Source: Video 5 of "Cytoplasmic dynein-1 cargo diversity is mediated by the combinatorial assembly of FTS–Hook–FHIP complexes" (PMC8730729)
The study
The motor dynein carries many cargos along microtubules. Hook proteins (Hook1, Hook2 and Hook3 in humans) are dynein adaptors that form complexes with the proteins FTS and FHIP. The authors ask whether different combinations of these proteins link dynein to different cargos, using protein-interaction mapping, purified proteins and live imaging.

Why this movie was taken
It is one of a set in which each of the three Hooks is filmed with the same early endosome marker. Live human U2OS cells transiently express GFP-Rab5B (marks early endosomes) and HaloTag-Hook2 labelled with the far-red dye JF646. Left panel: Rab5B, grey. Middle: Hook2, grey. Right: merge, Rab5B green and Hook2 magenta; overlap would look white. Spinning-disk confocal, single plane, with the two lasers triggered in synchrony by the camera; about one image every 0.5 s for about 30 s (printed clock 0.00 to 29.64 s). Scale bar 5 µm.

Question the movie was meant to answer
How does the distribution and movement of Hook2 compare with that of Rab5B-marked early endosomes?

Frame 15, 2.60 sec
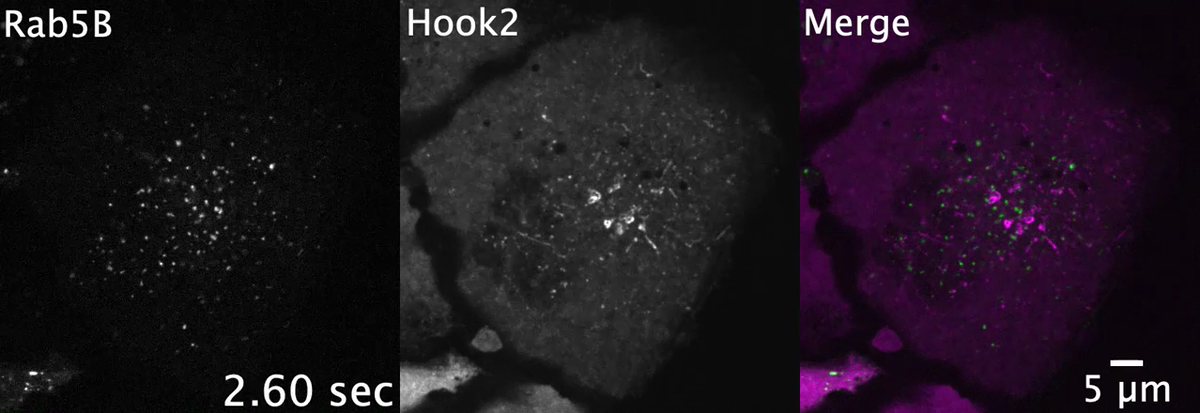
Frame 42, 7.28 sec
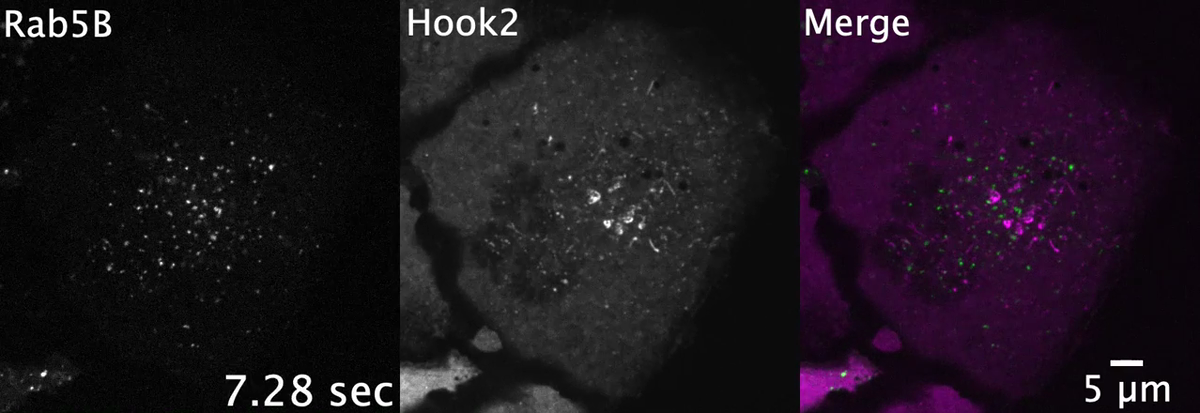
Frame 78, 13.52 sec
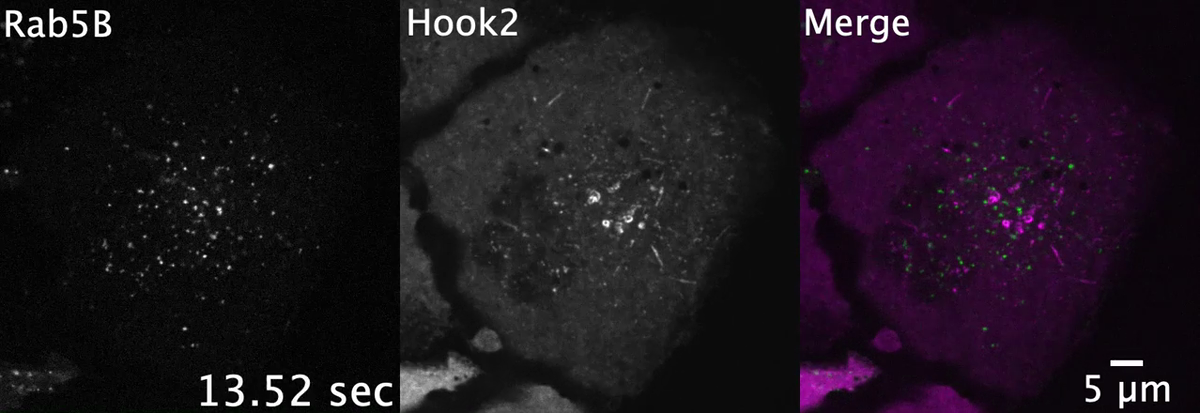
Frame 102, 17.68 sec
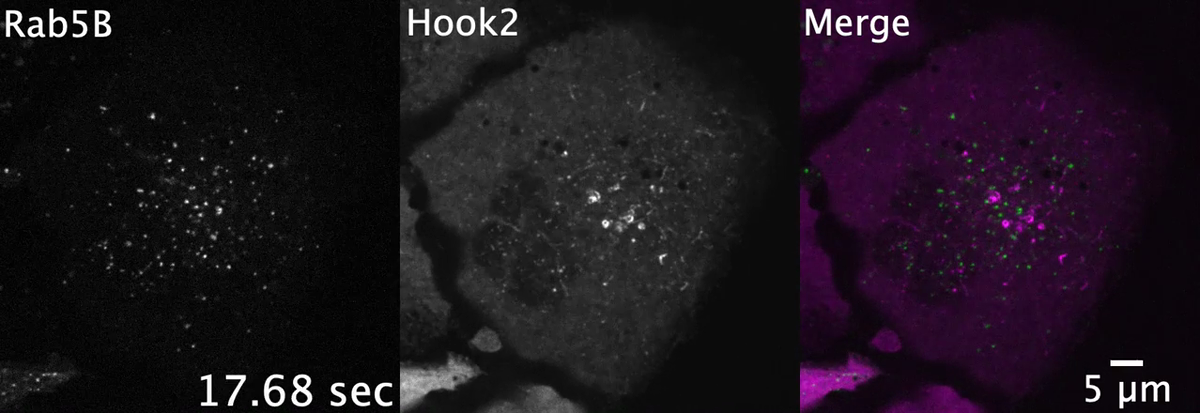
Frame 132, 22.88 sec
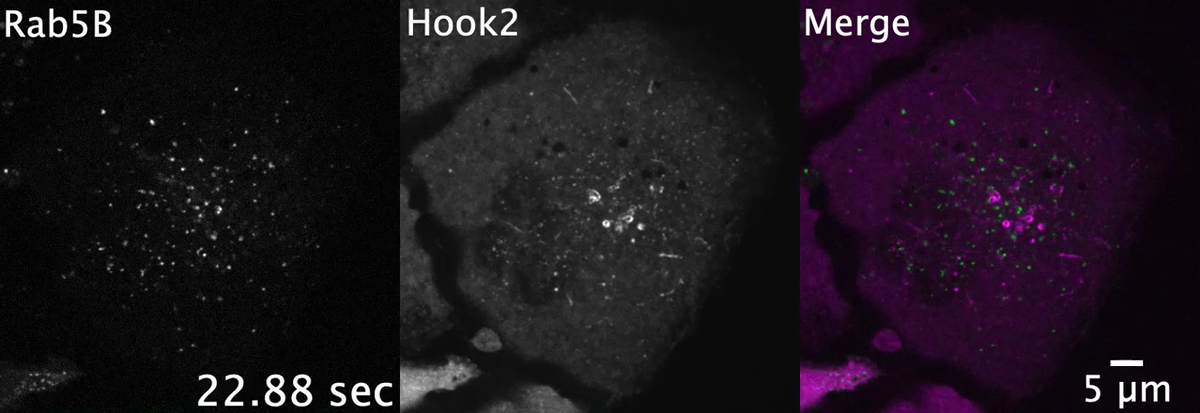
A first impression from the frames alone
A detached Hook2 filament repeatedly extends, recoils into a bright hook, re-extends on a new axis, then buckles. The filament separates from a cluster at about 3 s, lengthens to nearly 4 µm by about 14.6 s, and draws up into a bright compact hook by 17.68 s. It straightens again by 21.84 s, turned by roughly 60°, and kinks from 28 s. My notes found that total Hook2 signal was kept while the peak rose. Inference: Hook2 coats a flexible membrane tubule under intermittent motor tension, and release gathers the coat rather than shedding it. A dynein adaptor lining a whole tubule that switches tracks is not what an adaptor confined to a vesicle's leading tip would look like. Known from other work: pre-Golgi (Rab1) tubules are thin and move on microtubules. Hook2 on a bending microtubule or tilt through focus remains possible.

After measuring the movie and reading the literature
Hook2-coated tubule folds up, then re-extends elsewhere
A thin strand carrying the motor adaptor Hook2 shortens, stretches, folds into a small bright hook and stretches again in a new direction with its label kept through the fold, most simply a known kind of membrane tube (a Rab1 tubule) changing tracks, although the tracks and motors were not imaged here.

What was not tested comes first: this movie shows Hook2 and Rab5B only. Microtubules, motors and Rab1A are not imaged, so the cause of what follows is inferred.

Hook2 links dynein to cargo. In this cell it marks bright perinuclear bodies and many thin filaments. The filament chosen by the first reader is real and can be followed throughout. It first shortens from 3.1 to 1.8 um by 10 s, a step the reader missed, lengthens to 3.9 um by 14.6 s, compacts to 1.9 um at 17.7 s, and stretches to 3.3 um near 22 s on an axis turned by about 60 degrees. One tip advances while the other stays put; the fixed end lets go; the filament bends at a corner, and the old rear leads off while the old front is drawn in. The 'hook' is a fold with the ends exchanging roles. The late 'buckle' is uncertain because another filament lies close.

Hook2 signal is kept through the hook (5485 extended, 5509 folded) while the peak rises by half. It is not kept in the first shortening, where 17-21% is lost, so focus may contribute there. Drift, saturation and whole-cell focus do not explain the changes, and there is no Rab5B on the filament.

Does it repeat? In this cell, 2 of 7 candidates viewed fold onto a new axis, and in Video 9, which shows Rab1A and Hook2, 2 of 11 are clear events, one with a fold and turn of about 35 degrees. Hook2 total was roughly kept in 3 of 4 events measured. The exception, the second filament here, varied by 32% with an unstable trace. HaloTag alone is diffuse, so the tag does not make the filaments.

The best explanation is a pre-Golgi Rab1A tubule changing tracks. Out-of-focus tilt remains the main rival.

How new is it? The source reports Hook2 on Rab1A tubules, and its Fig. 6C shows, without describing it in the passages read, a Rab1A/FHIP2A tubule compacting and re-extending on a new axis. Extension and retraction of Rab1 tubules on microtubules is in print (PMC8750537), and tension from opposing motors has been proposed (PMC4021352). What is left is the fold with exchange of the leading end, and the adaptor staying on: a modest addition from a few events in two cells, with overexpressed protein and single planes.

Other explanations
1) Tilt or movement out of the focal plane, about 10% as the main cause. For: single plane; 17-21% of signal lost in the first shortening; unstable total in the second filament. Against: total kept in the hook while the peak rises, both arms of the V in plane, cell sharpness and drift do not follow length; Video 9 (b) keeps Rab1A and Hook2 totals while halving in length. Needs volumes, which do not exist here.
2) One filament leaving as another arrives, about 5%. Against: the arms of the V are joined in every image from 15.6 to 18.7 s. It does apply to the late kink.
3) Hook2 on a bending or sliding microtubule, about 3%. For: Hook proteins bind microtubules (established knowledge). Against: reversible shortening by about half with label kept; like tubules carry Rab1A.
4) Rab5B endosomal tubule: excluded to the sensitivity of the left panel.
5) Overexpression spreading Hook2 along the whole tubule: not tested here. It could explain full-length labelling but not the shape changes.

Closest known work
Nearest opened: PMC8750537 (in part): 'Dynamic GFP-RAB1+ tubules aligned along microtubules and showed extension/retraction movements', with an Arp2/3 inhibitor. Same: extension and retraction of Rab1 tubules on microtubules. Left as new: the fold with exchange of leading end and new axis, and Hook2 kept through it, without drug.
PMC8730729 (source, opened): same tubule type; Fig. 6C shows the fold and re-extension for FHIP2A/Rab1A but does not describe, measure or show it for Hook2.
PMC4021352 (opened): short, highly motile, occasionally branched ER-to-Golgi tubules, opposing motors and longitudinal tension; no adaptor and no fold cycle in the passages read.
PMC6182704 (review, in part): dynamic narrow Rab1 tubules, two-way movement.
PMC6013701 (in part): rod-like mitochondria retract during retrograde transport; same mechanical idea, other organelle.
PMC7390636 (in part): Rab1-dependent carriers; nothing on folding in the passages returned.

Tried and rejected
First measurement run returned no output, redone on a crop. The automatic search gave 20, 12, 11 and 16 hits and is not specific: on viewing, only 2 of 7 (this movie) and 2 of 11 (Video 9) were clear events, so no frequency is claimed. The second filament here folds by eye, but its signal is not conserved and its trace is unstable: kept as a shape repeat only. In Video 9 (a) Rab1A rises from 3762 to 5196 on re-extension, which is not conservation; nearby puncta may have entered the mask. 'Buckling' after 28 s not accepted as firm. Simple recoil into a blob rejected in favour of a fold at a corner. Videos 1, 3, 4, 6, 7, 8, 10 and 11 were not opened. Searches gave nothing closer.

